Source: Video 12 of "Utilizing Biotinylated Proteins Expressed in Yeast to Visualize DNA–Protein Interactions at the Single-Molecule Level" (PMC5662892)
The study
The authors purify biotinylated proteins from budding yeast, label them with streptavidin-coated quantum dots (Qdot705), and image them with DNA in flow cells by TIRF microscopy. There are no cells in the field.

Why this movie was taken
It appears to belong to the set on ORC (origin recognition complex) and a 50 kb lambda DNA carrying two inserted yeast origins, ARS1 and ARS609, tethered to the coverslip by its right end (inverted orientation). This single greyscale panel is most likely the DNA channel: double-stranded DNA stained with SYTOX Orange, 532 nm excitation. The channel is not labelled, so this is inferred; ORC-Qdot705 was imaged separately with 405 nm. In the paper's setup, buffer flows left to right at 100 µl/min. Methods give 100 ms exposure and 100 ms interval; no clock is printed. 21 frames. Scale bar 10 µm.

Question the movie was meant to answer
How do the tethered molecules lie and behave under flow, as the reference for locating bound protein along them?

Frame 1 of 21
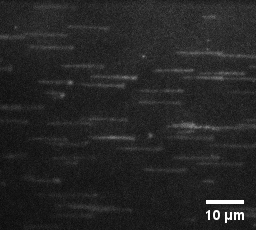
The system is a set of single DNA molecules, each probably a 50 kb lambda DNA carrying yeast origins ARS1 and ARS609 and held to the coverslip by its right sequence end. In yeast, the six-subunit ATPase ORC binds such origins and helps load the Mcm2-7 helicase. Here the DNA is the ruler: if its tethered end and extension are known, the position of an ORC-Qdot can be converted into sequence, with the inverted tether reversing the map. The contrast is presumably SYTOX Orange intercalated in the duplex, so ORC is not seen.

The molecules are already extended and nearly parallel, as expected if drag pulls each chain downstream against its coiling entropy. Many well-separated ones span about 11-12 µm, roughly two-thirds of the 17 µm B-form contour. With left-to-right flow, the left ends should be the tethers, where tension is highest, and the right ends free and slack. Bright knobs at the right end of a few molecules fit free-end coiling, though one still cannot prove it. Strands exceeding 20 µm are probably neighbours overlapping end to end; stubs of about 3 µm may be broken or partly stuck DNA. The coming frames can test which ends move.

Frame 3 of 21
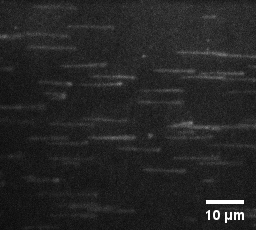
The DNA now behaves like chains held at one end: flow drag keeps each molecule stretched while thermal motion lets its downstream end recoil and extend. Over these two intervals (probably 0.2-0.4 s), the left ends of the clearest isolated molecules hold position within blur, whereas their right ends shift by about 0.5-1.3 µm. Some molecules lengthen and others shorten, and one right end gathers into a brighter knob as it retracts, as expected if slack DNA coils there. Immobile spots rule out stage drift, and the mixed directions argue against a flow pulse acting on all chains together.

This supports left-end tethering. Tension is drag summed over all DNA downstream, so it should fall toward the free end, making an ORC position there less certain. In the bright overlapping cluster, one short strand's right end swings away from its longer neighbour, supporting separate overlapping molecules. The knob at the right end of an 8 µm molecule swings about 0.3 µm across the flow while its left end holds, so that end is mobile too. The 3 µm stubs keep their length; the top-right one dips slightly at its right end and returns, which fits a short fragment held once at its left end.

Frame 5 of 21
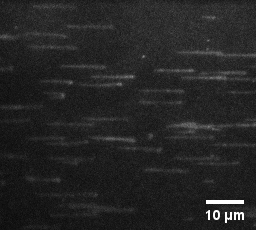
The tethered DNA now also swings sideways, as expected for a chain pivoting about a fixed upstream anchor. The free right end of one isolated molecule drops about 0.7 µm across the flow while its left end stays put. The brightest isolated strand keeps straight for one interval, then tilts by a similar amount in the next. Other right ends move along the flow instead: some extend and one retracts by about 0.7 µm. This lack of coordination favours thermal motion, probably largest where tension is lowest, over a change in flow.

The strand over 20 µm long near the upper right now shows a lateral step where one molecule ends and another continues, strengthening the view that it is two overlapping DNAs.

For mapping ORC, a 0.7 µm sideways swing shortens a 12 µm projection by only about 0.02 µm if the chain tilts as a whole. Axial recoil matters far more: 0.7 µm is about 3 kb at the average extension.

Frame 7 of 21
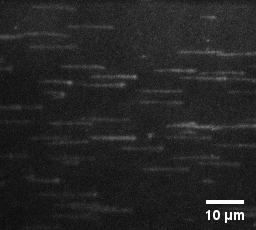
Flow tension now pulls displaced DNA back into line. The brightest isolated molecule, tilted one step earlier, lies straight along the flow again within a single interval and stays so in the next, its left end fixed. That is what a taut, tethered chain should do: thermal kicks push it sideways and tension restores it. From other stretching work, DNA extended to two-thirds of its length carries roughly 0.2 pN on average, ignoring the dye's lengthening effect.

Right ends still move independently: three in the middle of the field advance 0.6-0.9 µm, while two nearby retract about 0.6 µm. One advancing end carries its bright knob with it, strengthening the idea of a coiled, mobile free end. The knob on the 8 µm molecule drifts back only about 0.2 µm, but it swung farther earlier, so that end is more likely a compact free coil than one stuck to the glass.

At the left edge, an upstream molecule now appears continuous with its downstream neighbour, probably because its free end reached past the next tether, not because they joined.

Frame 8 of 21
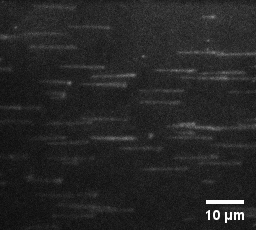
The DNA free ends keep fluctuating independently, and two close neighbours show it best. Of the parallel pair near the middle of the field, about 3 µm apart, the upper molecule's right end advances roughly 0.5 µm while the lower one's retracts by a similar amount or slightly more. Because such close neighbours should feel nearly the same flow, thermal motion of each chain explains this better than a local flow change. Upper left, another molecule shortens by about 1 µm at its right end while its left end holds, a recoil worth about 4 kb at its average extension.

A bright molecule left of centre tilts, its right end swinging about 0.4 µm across the flow around a nearly fixed left end.

At the left edge, the last 1-2 µm of the upstream DNA dims beside its neighbour, so the two no longer look continuous. Its free end probably recoiled, which supports overlap rather than joining; the bright stretch farther upstream was already there in the earlier frames and is not the end. The knob on the 8 µm molecule moves only about 0.1 µm, too little to add anything.

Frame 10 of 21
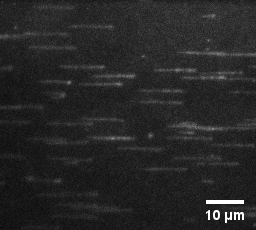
The DNA free ends now show extension followed by fast recoil. In the parallel pair near mid-field, the upper molecule's right end advances about 0.7 µm in one interval and retracts about 1 µm in the next, while the lower one's end only creeps forward. The brightest isolated molecule behaves similarly: its end thins into a dim tail, then pulls back. A thin tail fits slack DNA briefly drawn out and thermally recoiling, so a chain can move by kilobases within one exposure interval. In other work, singly tethered lambda stretched by flow to 11.9 µm jitters by about 0.4 µm at its free end (PMC12377632), so recoils of this size need no change in flow. An ORC-Qdot near that end would need averaging over many frames.

Sideways tilts also keep relaxing. A tilted molecule left of centre starts to realign with the flow, and the lateral step in the long upper-right strand nearly vanishes, probably as the upstream DNA's free end swings onto its neighbour.

The knob on the 8 µm molecule slips back upstream by only 0.1-0.2 µm. The top-right stub's right end swings by 0.3-0.4 µm across the flow while its left end holds, as a short, singly tethered fragment should.

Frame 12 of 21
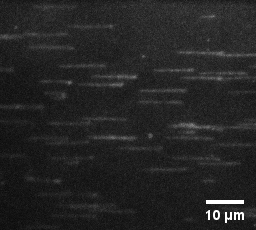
The overlapping DNAs separate again, showing that the strands longer than 20 µm are two independent molecules sharing a flow line. In the upper-right strand, the lateral step that had nearly vanished returns. The upstream DNA ends in a slight knob beside its neighbour, probably because its free end swung off again. In the bright cluster, an upstream end may droop slightly below the DNA continuing past it, but by less than the blur. Proximity therefore has not meant joining, and an ORC-Qdot in such an overlap could not be assigned to one molecule.

Free ends elsewhere stay uncoordinated. In the mid-field pair, the upper molecule extends by about 0.9 µm over two intervals, while the lower one recoils by about 0.8 µm and then recovers. One DNA above them tilts and realigns, ending about 0.6 µm shorter, as its downstream neighbour extends by roughly 1 µm. Steady drag with independent thermal motion still explains this best.

The knob on the 8 µm molecule hardly moves in this interval; a compact coil on a free end would look the same as a stuck one over so short a time.

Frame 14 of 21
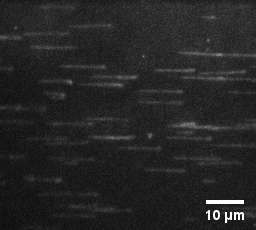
Overlapping DNAs meet and part independently, as expected if each upstream free end moves on its own beside a neighbour's tether. In the long upper-right strand, the lateral step shrinks and is gone two intervals later, leaving a bright patch where the upstream end, probably slack, lies over its neighbour. At the left edge the opposite happens: the upstream end drops away and a gap opens. A common change in flow would not easily do both.

In the mid-field pair, the upper molecule recoils by about 0.8-1 µm over the two intervals and its end brightens, which fits slack DNA gathering there, while the lower one's end barely moves. Left of centre, one bright DNA's right end shoots out by about 0.9 µm in the first interval, fanning sideways, and recoils by nearly as much in the second.

The top-right stub levels as its right end drops about 0.2 µm, in keeping with a short DNA held at its left end. The knob on the 8 µm molecule shifts by about 0.2 µm, sideways and slightly downstream, more than immobile spots do, so that end is mobile.

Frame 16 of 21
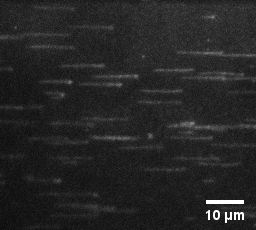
The overlapping DNAs part and meet once more, so each approach seems to be brief contact, not lasting attachment. In the upper-right strand the upstream free end stays on its neighbour for the first interval, then swings off in the second, so the lateral step returns. At the left edge the gap narrows and closes as the upstream DNA's end smears out and loses its brightness, which fits slack DNA being drawn downstream.

Just below the upper-right strand, one DNA swings from tilted one way to the other. Its right end crosses the flow by about 0.8 µm over two intervals while its left end holds, as a pivoting tether predicts. The brightest isolated molecule instead puts out a dim tail of about 1 µm in the second interval. The mid-field pair barely changes.

One upper-left molecule's left end appears nearly 1 µm farther upstream. Flow cannot push a tether that way, so a faint tethered end becoming visible is likelier, and such ends are less exact map origins than I implied.

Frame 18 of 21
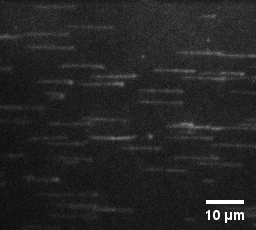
The DNA is now redistributing along its length, not only at the free tip. Just below the long upper-right strand, one molecule's right end hardly moves, yet its downstream 6 µm brightens in the second interval while a stretch upstream dims. Slack DNA probably collects toward the free end, although that stretch may instead have risen out of the TIRF field, or a second molecule may overlap. If slack moves this way, an ORC-Qdot could shift in position without the end shifting, so a linear position-to-sequence conversion is only an average.

Overlapping DNAs left of centre separate by just over 1 µm as the upstream one's drooping end straightens, again showing contact without joining. The brightest isolated molecule recoils its 1 µm tail in one interval. Its left end looks slightly farther upstream, but by no more than 0.4 µm, about the scatter expected for so faint an end, so it still counts as fixed.

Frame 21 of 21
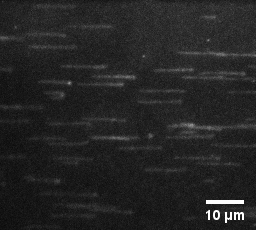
The DNA now evens out along its length. Just below the long upper-right strand, the molecule whose downstream 6 µm had brightened regains its dim upstream stretch and becomes nearly uniform by the second interval, with its right end within about 0.4 µm. This reversal fits slack redistributing under tension, though the DNA sinking back toward the coverslip in TIRF would look similar. It makes a permanently overlapping second molecule less likely.

The brightest isolated molecule pays out about 1 µm over three intervals, more slowly than its earlier recoil, while the mid-field pair's ends change by no more than about 0.5 µm. The upper-right strand's step nearly vanishes again as a gap opens at the left edge. The 8 µm molecule's knob recoils by roughly 0.5 µm along the flow and brightens, as a coil at a free end would when slack gathers in it; a stuck end could not do this.

Overall, the molecules behave as flow-stretched, mostly left-tethered chains with independently fluctuating right ends. Across the flow, right ends wander about three times as far as left ends, and the motions of different molecules are uncorrelated. Positions are therefore best averaged on isolated DNAs. The DNA signal alone cannot show that the tether is the right sequence end; ORC at known origins could test that.

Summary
Single DNA molecules, each probably a 50 kb lambda carrying ARS1 and ARS609 and stained with SYTOX Orange, act as flow-stretched springs held at one end. Drag pulls each chain downstream while coiling entropy pulls it back, so tension should be greatest at the tether and fall toward the free end. The movie spans about 2-4 s, depending on how exposure and interval combine. Isolated molecules extend about 11-12 µm from the start, about two-thirds of B-form length, and their average stays at 11.2-11.7 µm with no trend. Singly tethered lambda in another flow cell extends 11.9 µm and jitters 0.4 µm at its free end (PMC12377632), much as here. Within the first 0.2-0.4 s (frame 3), right ends shift by 0.5-1.3 µm. Sideways tilts appear by frame 5 and relax within one interval by frame 7. One tip recoils about 1 µm in a single interval near frame 10. Overlapping molecules part and meet repeatedly (frames 7-21). Right-end motions are uncorrelated between molecules, which favours thermal motion over flow pulses. ORC is not visible in this panel.

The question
The movie answers it partly. It shows clearly how the DNA lies: parallel to flow, mostly 11-12 µm long, pivoting about its left end. Across the flow, left ends wander about 0.06 µm and right ends about 0.17 µm. Along the flow, faint left ends cannot be located better than about 0.3 µm (frames 16 and 18), which limits the map origin. A 1 µm recoil equals about 4 kb, so positions should be averaged over frames, and overlaps (frames 10, 16 and 21) are unsuitable for mapping. The paper's companion Qdot movie, probably ORC, shows the same field: dots on the upstream half of a molecule mostly jitter 0.03-0.1 µm along the flow, those near right ends about 0.3 µm, and immobile dots off the DNA 0.02 µm. That gradient supports left-end tethering and shows the ruler is sharpest near the tether. This panel alone cannot show which sequence end is tethered, where the origins lie or where ORC binds, and there is no flow-off or reversed-flow control.

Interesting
1. One short molecule left of centre bends back as a hook about 5 µm long (frames 7, 16 and 21). It may be held at two points, with flow bowing out a loop. In the companion movie a Qdot sits at the bend and moves with it, so bound protein may instead bridge two DNA stretches. I am moderately sure of the shape, less of the cause. Reversing flow should flip a true loop; cutting it once should release two arms.

2. The brightest isolated molecule has ordinary length but puts out a dim tail (frames 9, 16 and 21). It carries about 2.4 times the total signal of nearby molecules, and the tail is about as bright as one of them. Two DNAs probably lie side by side, perhaps sharing one multivalent streptavidin, with one reaching farther. My confidence is moderate, as dye loading or TIRF depth could differ. Stepwise loss after cutting would test this.

3. The 8 µm molecule keeps a bright knob that swings about 0.3 µm across the flow (frame 3) and recoils about 0.5 µm along it (frames 18-21), so its end is not stuck. A companion Qdot moves with the knob. Since Qdots lying off the DNA give no clear signal in this panel, the knob is probably compacted DNA, perhaps gathered by ORC-Qdots. My confidence is low on the cause; stronger flow, or salt that strips ORC, should open it.

